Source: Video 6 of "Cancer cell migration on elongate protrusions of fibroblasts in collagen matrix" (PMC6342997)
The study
The authors grow human cancer cell lines together with human fibroblasts, on flat dishes and in 3D collagen gel, film them, and use antibodies and siRNAs to test which molecules matter for contact between the two cell types.

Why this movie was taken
It is the antibody-treated counterpart of an untreated movie (Video 1). GFP-labelled Panc-1 pancreatic cancer cells (green) were added to a semi-confluent 2D culture of unlabelled WI-38 fetal lung fibroblasts, seen in phase contrast. The supplement says Panc-1 cells were pretreated with a function-blocking antibody against integrin α5β1; the main text cites this movie for WI-38 cells pretreated with an anti-fibronectin antibody, so which antibody was used is unsure. Single panel, phase contrast with GFP overlaid; images every 5 min; printed clock from 0h00m to 2h00m. Scale bar 50 µm.

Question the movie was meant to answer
With the antibody present, how do the Panc-1 cells behave on the fibroblasts over two hours, in attachment, shape and movement?

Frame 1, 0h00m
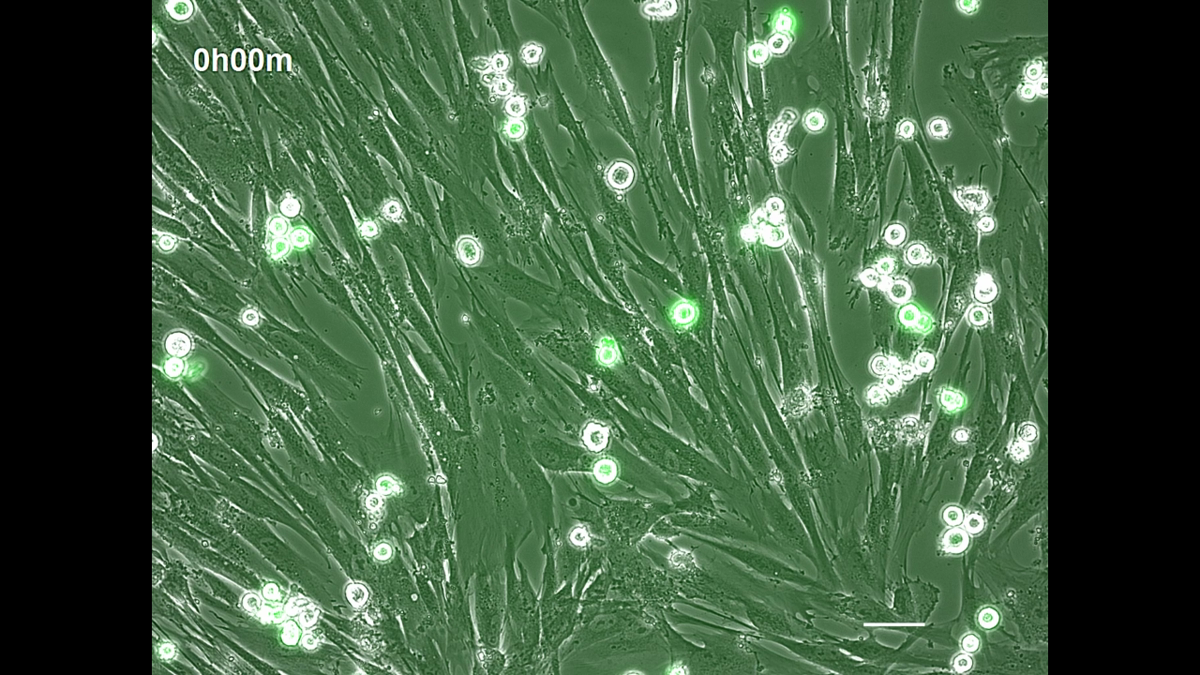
The WI-38 fibroblasts form a living substrate: long, spread cells aligned in parallel arrays, with bare dish left between them because the layer is only semi-confluent. Fibroblasts normally secrete fibronectin and assemble it into fibrils along their surfaces, and in many cell types integrin α5β1 grips it through its RGD site. That bond recruits talin and links to actin, so a cell landing from suspension can anchor, push out protrusions, flatten and crawl. The antibody should cut this link from one side or the other, by blocking the integrin on the Panc-1 cells or the fibronectin on the fibroblasts; either way, the movie asks how much of attachment, spreading and movement depends on it.

At the start, the Panc-1 cells are still in their suspension shape. Nearly all are round and strongly refractile, so they are thick and unspread, lying singly or in clumps over fibroblasts and gaps alike. GFP varies widely, and many round cells show little; these are probably weakly expressing Panc-1 cells, though some could be rounded fibroblasts. A few have irregular, ruffled edges, perhaps early contact or poor health. Rounding is expected just after seeding, so it does not yet show an antibody effect, and one frame cannot tell resting cells from bound ones.

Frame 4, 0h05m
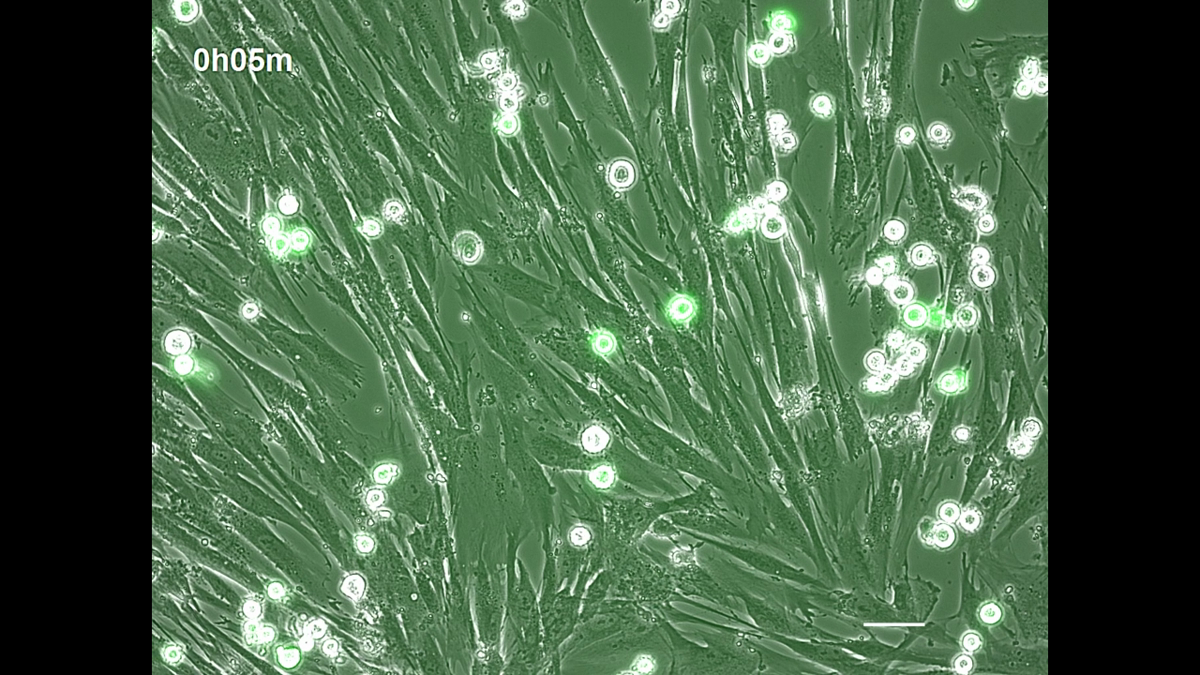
The Panc-1 cells are mobile but almost none have spread, so any grip they have on the fibroblasts is still loose. Almost all stay round and refractile, yet several shift by up to about a cell diameter in five minutes while the fibroblasts beneath hold their positions. The clump in the lower left loosens and the groups near the large gap rearrange, so contacts between Panc-1 cells are weak or still sorting out.

Neighbours move in different directions, which argues against stage drift or one uniform current. At up to roughly 3 µm/min without visible flattening, rolling, jostling or settling is more likely than integrin-driven crawling, though short protrusions hidden under the cells cannot be excluded. Beside the gap, an irregular GFP-filled body shifts outward from a round GFP-positive cell; it could be a second cell trying to attach or large blebs of its partner.

One exception is a lone cell without clear GFP left of centre, which loses much of its halo within these five minutes. It is either flattening very early or swelling as it dies. Spreading normally takes longer than this, so weak anchorage elsewhere cannot yet be credited to the antibody.

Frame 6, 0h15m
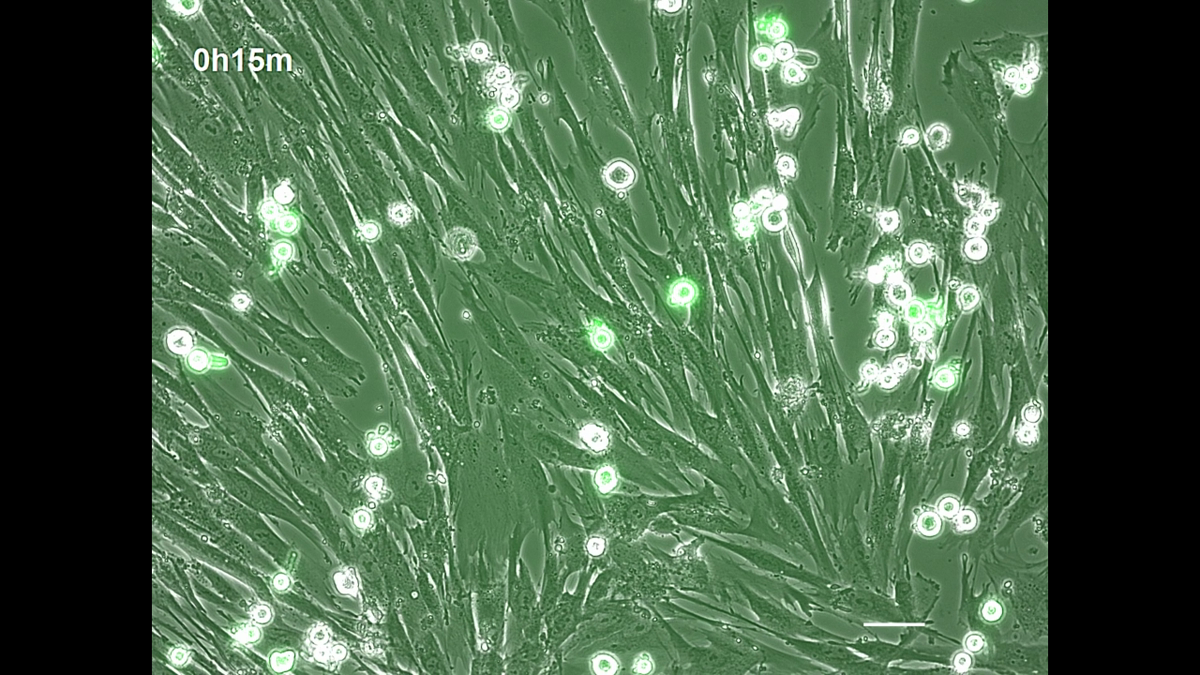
Many Panc-1 cells are now pushing out smooth, rounded or finger-like lobes while their bodies stay round and refractile. One cell at the left edge extends a GFP-filled finger longer than it is wide, another near the lower-left group points one away from the clump, and others are ringed by several lobes. These look like blebs: probably, actomyosin contraction pressurises the cytoplasm and membrane bulges where it detaches from the cortex. Blebbing needs little adhesion and often occurs in freshly detached cells, so it shows active cortices but not a grip on the fibroblasts. With five minutes between images, individual bleb cycles are missed.

Only two cells, both without clear GFP, leave the refractile state. The lone cell left of centre becomes a pale, granular disc nearly 30 µm across; its smooth circular edge fits radial spreading, but also a swollen dying cell. A cell at the upper right, beside open dish, is dimming. Elsewhere, one cell travels about 35 µm in ten minutes to join the group at the top, and another leaves its cluster, so attachments remain reversible above the nearly stationary fibroblasts.

In untreated Video 1 most cells at this time have smoother rims, though a few carry lobes, so the antibody may favour blebbing; two single movies cannot settle it.

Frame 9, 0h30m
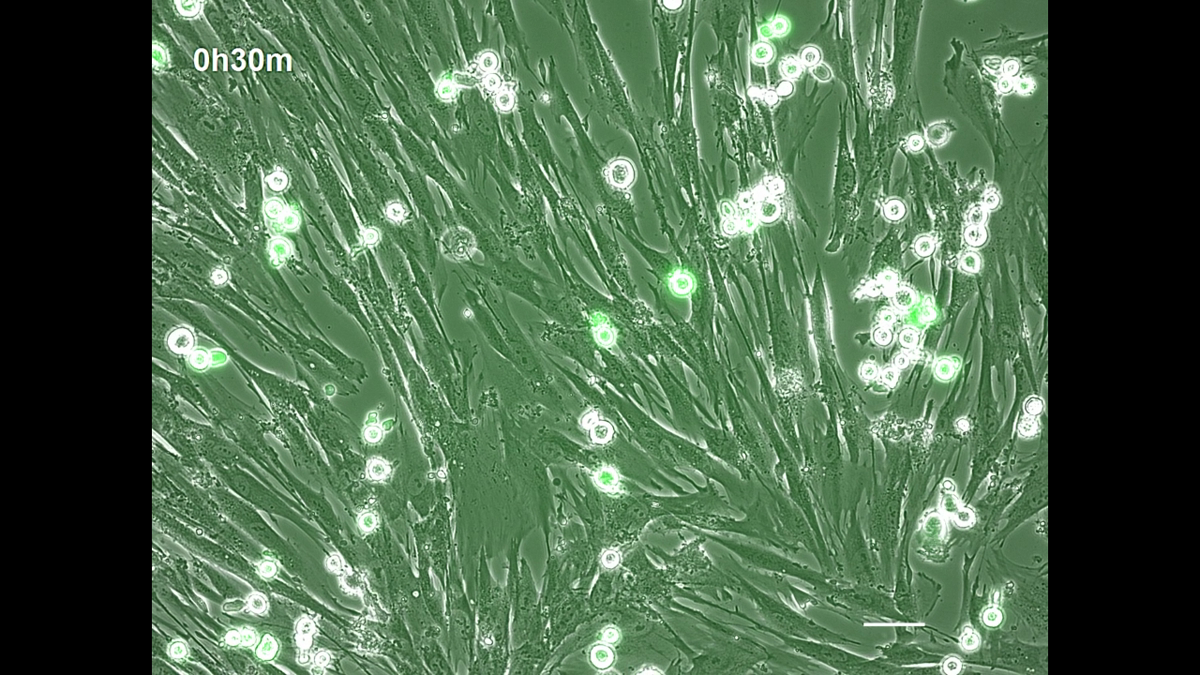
Most Panc-1 cells remain anchored too weakly to spread, though their cortices stay active. Nearly all are still round and refractile, and contacts keep changing: one cell joins the clump above the gap and a doublet joins the top group, while a GFP-positive cell swings about 40 µm around its cluster within five minutes, probably rolling or pivoting. A single cell on the left instead travels steadily, about 25 µm in fifteen minutes, roughly along the fibroblast axis; weak crawling or passive rolling could explain it.

Some lobes appear longer-lived than brief blebs: the left-edge finger and one in the top group recur in every image, although regrowth between images is possible. A small GFP-positive sphere now lies apart from a lobed cell on the left, perhaps a shed bleb.

The first convincing spreading is under way in a few cells. In the lower-right trio, one GFP-positive cell pushes out a thin, granular skirt with a ruffled margin and loses part of its halo. The dimming cell at the upper right is now thin and low in contrast, and an irregular cell near the lower-left group is also losing refractility. In untreated Video 1 the total refractile cell area has already fallen to about three-quarters of its start by thirty minutes, whereas here it has not fallen, so spreading is slower with antibody present.

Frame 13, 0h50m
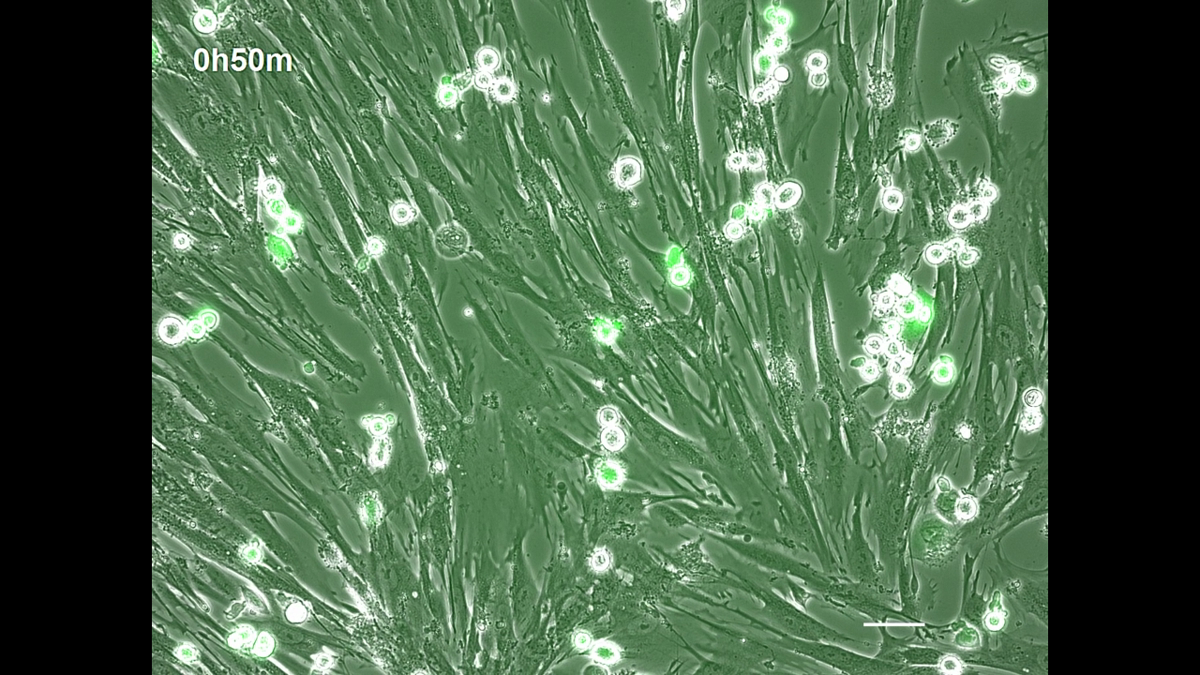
A growing minority of Panc-1 cells is spreading, while most stay loosely held. The broadened GFP-positive cell by the lower-right trio has lost its refractile rim and stays thin and granular; retained GFP argues against a ruptured, dying cell. A second member of the trio flattens against it. The lowest cell in the left-hand group flattens into an irregular patch, and a single cell below it becomes a thinner spindle along the fibroblast axis. A GFP-filled sheet also broadens beside the large right-hand cluster. Near the lower-left group, a cell with a long finger loses its halo within about five minutes, at 0h40m to 0h45m, while the finger remains, so a cell can keep a bleb-like lobe as its body flattens. Probably these cells have engaged residual unblocked α5β1–fibronectin bonds or other adhesion receptors; Panc-1 cells also adhere strongly to vitronectin (PMC2361410).

Elsewhere, the compact clump above the gap loosens and releases a pair, and a cell leaves the right-hand column to join a neighbour. The bright central cell grows a GFP-filled lobe that shifts from its side to its top within about ten minutes, suggesting a travelling bleb or a pivoting body.

The block looks partial or bypassable, but strong: in untreated Video 1 refractile cell area is already down to about half by this time, and here it is almost unchanged.

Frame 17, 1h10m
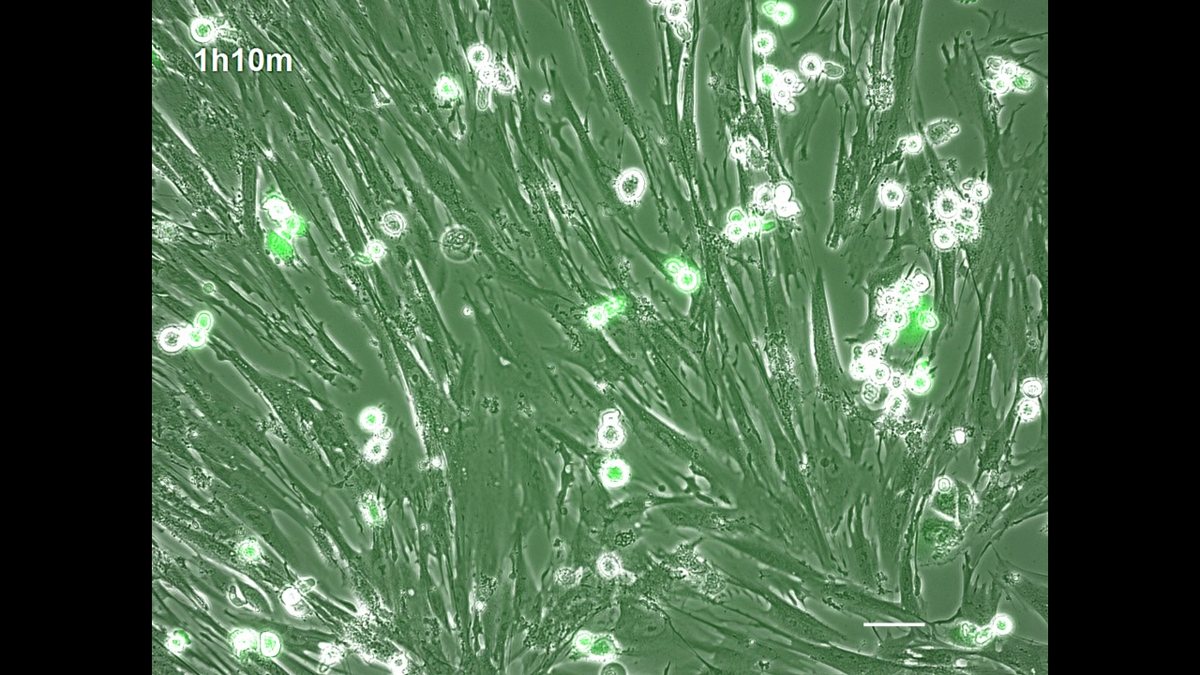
Spreading is gaining more Panc-1 cells one at a time, but most remain round and loosely held. Beside the broadened GFP-positive cell at lower right, a formerly refractile neighbour loses its halo and becomes thin and angular; in a doublet left of the large gap, one partner also turns flat and granular while the other stays round. Earlier spread cells stay thin, so their adhesion now looks stable, probably through unblocked or alternative receptors.

Round cells instead gather. Two clumps at the right join into one, and a GFP-positive cell moves roughly 20 µm to the big cluster below, lobes still active. Panc-1 cells probably stick to each other, possibly through cadherins, when grip on the matrix is weak, though passive rolling could also bring them together.

A large oval cell by the gap furrows, then resolves into two rounded halves within about fifteen minutes. This is probably cytokinesis, although large blebs could mimic it; if it is division, that cell's roundness reflects mitosis rather than blocked adhesion.

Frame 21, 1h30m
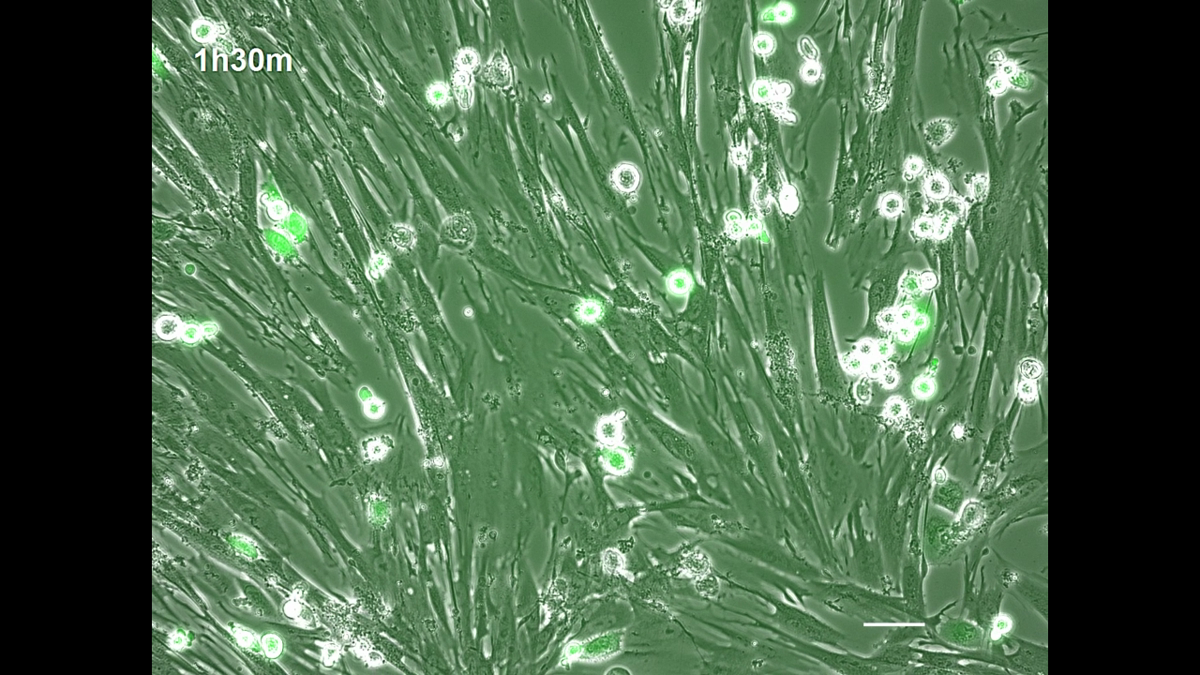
Spreading now takes hold in more Panc-1 cells, with several aligning to the fibroblasts, though most remain round. A GFP-positive cell at lower left progressively loses its halo and becomes a spindle along the fibroblast axis. At the bottom edge, a GFP-positive cell stretches into a long, flat body whose narrow end stays joined to a round companion, and another becomes a thin oval at lower right. Two members of the left-hand group are also flatter, with smoother outlines. Probably, adhesions that escape the block hold protrusions long enough for actin to flatten the cell, while fibroblast ridges or matrix guide its axis.

Spreading can also be lost. The last member of the lower-right trio to flatten draws up at about 1h25m into a thick, haloed oval while its two neighbours stay thin, so its adhesions were probably too weak to resist contraction. Two GFP-positive cells near the centre withdraw their lobes and become round again, consistent with bleb retraction, and round cells still reshuffle around the right-hand clusters.

The two halves by the gap draw together into a single, very bright oval outline. Daughters lying partly over each other, a failed division or reversible blebbing could all give this, so cytokinesis is not proven.

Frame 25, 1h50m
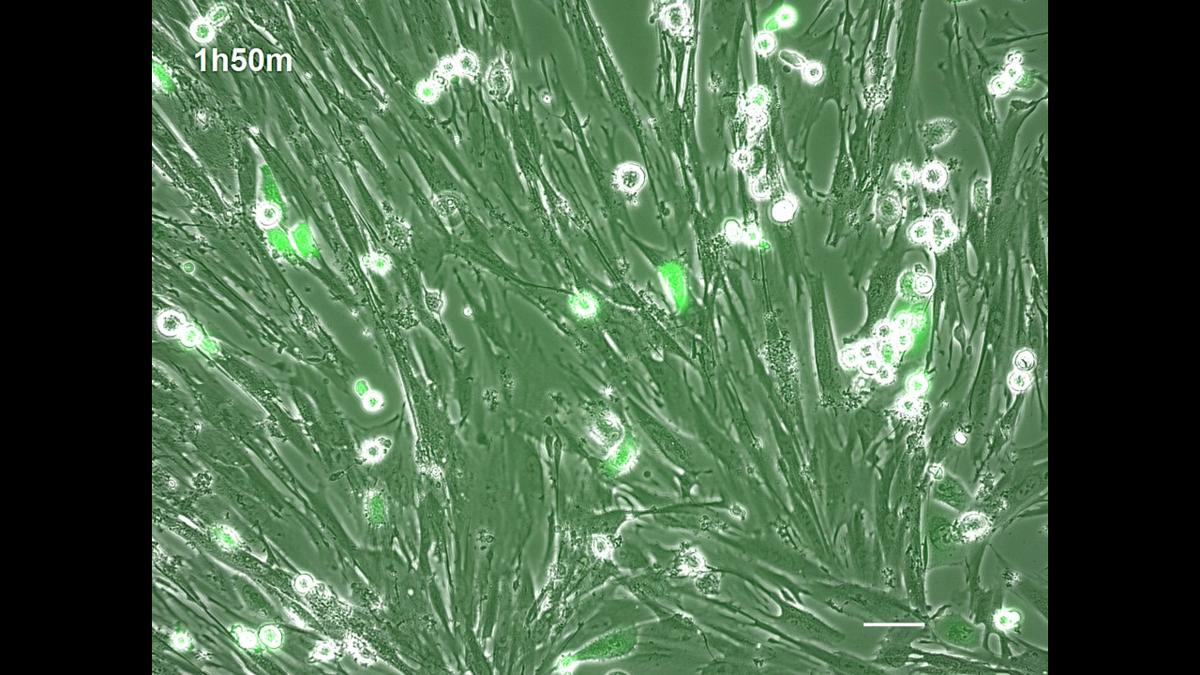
Spreading now reaches the brightest Panc-1 cells, and it can be fast once grip is established. The bright central cell stays round until about 1h35m, bulges to one side, and within ten minutes is a thin, largely halo-free fan along the fibroblasts. Its earlier lobe withdrawal therefore did not mean it had failed to spread. The doublet below follows, its GFP-positive partner extending first and the other flattening by 1h50m. In the left-hand group, one cell draws out into a long taper and two become angular, while a round cell stays perched among them. Probably, enough adhesions formed for actin protrusion to outpace cortical contraction.

That balance can reverse: the lower-left GFP-positive cell I described as a spindle shortens, regains a halo and shifts, so its attachment was not stable. The re-rounded member of the lower-right trio also stays thick. Most cells in the right-hand clusters remain round, though two beside them flatten, one into a narrow spindle and one losing its halo.

Spreading is thus uneven rather than abolished, but far behind normal: refractile cell area is still about four-fifths of its start here, against about a quarter in untreated Video 1 at the same clock time.

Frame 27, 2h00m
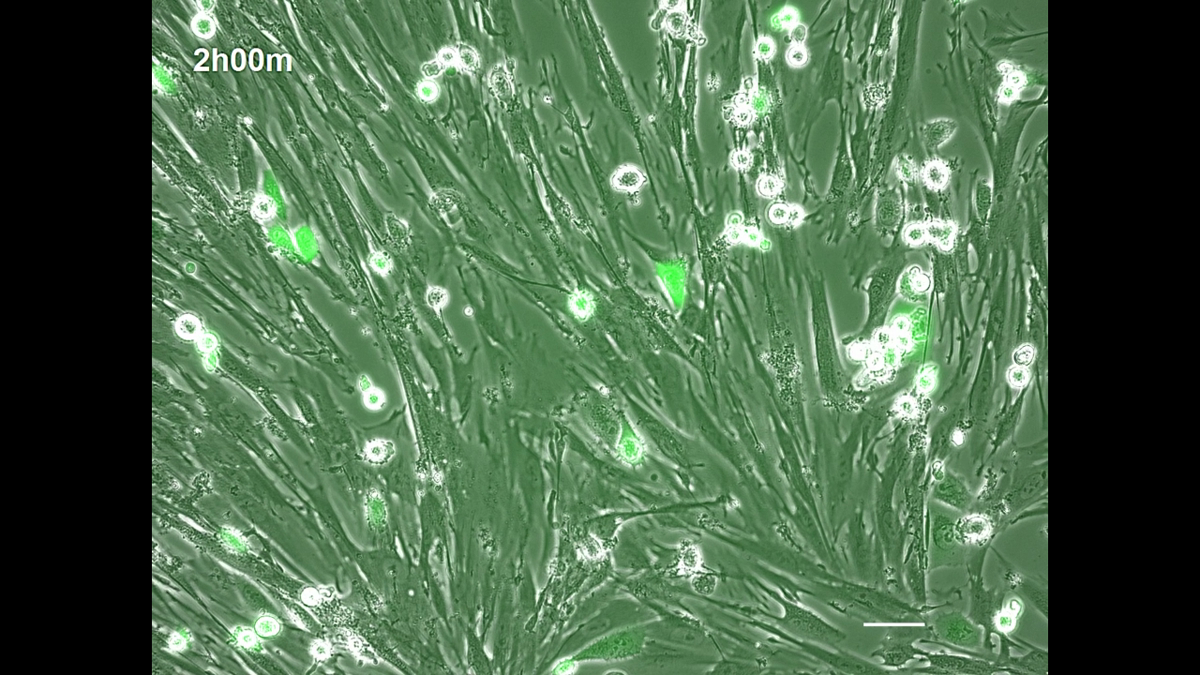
By two hours, grip on the fibroblasts remains uneven and still reversible among the Panc-1 cells. A few gain ground: two cells above the large right-hand cluster lose refractility, one becoming a thin granular oval, and the non-GFP partner of the doublet below centre settles flat. The bright central fan stays flat and sharpens into a triangle tapering along the fibroblasts, so its adhesions appear to be holding.

Others give way. The doublet's GFP-positive partner contracts into a haloed teardrop, and the long taper in the left-hand group shortens slightly. Probably, contraction pulls on adhesions too sparse or weak to bear it. The lower-left GFP-positive cell lengthens again, so rounding need not be final. An unlabelled cell left of centre also rounds up on a long trailing process; it may be a WI-38 fibroblast rather than a Panc-1 cell.

The bright body by the gap now resolves into two adjoining cells. The clearer one is about 17–18 µm across, against about 21 µm for the cell before it furrowed, which is close to the size expected of a daughter, so it probably did divide.

Most cells remain round, blebbing and clustered, and several still shift 10–20 µm. In untreated Video 1 most Panc-1 cells are flat by now, so adhesion is clearly impaired here; which molecule the antibody blocked cannot be read from the movie.

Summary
Panc-1 cells arrive rounded on living WI-38 fibroblasts and must build adhesions strong enough for actin-driven spreading to overcome cortical contraction. At 0h00m nearly all are round and refractile. By 0h15m many push out lobes, probably blebs, while cells roll, jostle and exchange partners over nearly stationary fibroblasts, so grip is weak. A few cells begin to flatten within the first half hour, including a GFP-positive cell in the lower-right trio and one at the upper right, and more follow by 0h50m. By 1h30m further cells are flat or elongated along the fibroblasts, including members of the left-hand group, although one of the trio rounds up again at about 1h25m. The bright central cell stays round until about 1h35m, then flattens within ten minutes and remains a tapered fan at 2h00m. At two hours roughly twenty cells are flat and about fifty still round, many of them clustered at the right. Adhesion and spreading are therefore uneven and reversible, probably using unblocked integrin–fibronectin bonds or other receptors.

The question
With antibody present, most Panc-1 cells stay loosely attached, round and blebbing through two hours (0h15m, 0h50m, 2h00m). They shift, pivot and regroup, but sustained crawling is not clearly shown. A minority spreads from about 0h30m, often along the fibroblasts, and some later retract. Compared with untreated Video 1, spreading is both delayed and reduced: total refractile cell area is almost unchanged here at 0h50m but already halved there, and at 2h00m about three-quarters to four-fifths remains here against about a quarter there. Long lobes also look more common here. This is one field each, and the Video 1 field has more open dish and brighter GFP, so an isotype-antibody control and replicate fields are still needed. Nor can the movie show whether α5β1 or fibronectin was blocked, or how completely.

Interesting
1. Lobes persist for over an hour in some cells, and one lower-left cell flattens at about 0h45m while keeping its lobe. Blebs might probe for adhesive sites, or simply reflect high contractility at weak adhesion. Blebbing itself is likely; a role in spreading is speculative. Image F-actin and membrane every few seconds, with and without ROCK or myosin inhibitors.

2. Spreading can switch on late and quickly, then reverse in some cells. This could reflect an adhesion threshold, with too few bonds to bear contraction, or slow recruitment of other receptors: Panc-1 cells adhere strongly to vitronectin (PMC2361410), and in mouse fibroblasts αV-class integrins bind fibronectin faster than α5β1 (PMC5290147). I am confident of the shape changes, less of the cause. Follow labelled paxillin or talin while varying antibody dose, co-block αV integrins, and add or wash out antibody mid-movie.

3. Many clustered cells at the right stay round, whereas three of the left-hand group are flat beside a round companion at 2h00m. Several of the cells still round in Video 1 are also in clumps, so clustering may hold cells back without antibody too. Cell–cell adhesion may compete with spreading, or perched cells may lack access to fibroblast matrix. Confidence is low. Vary seeding density, block E-cadherin, and locate cells relative to stained fibronectin in confocal stacks.

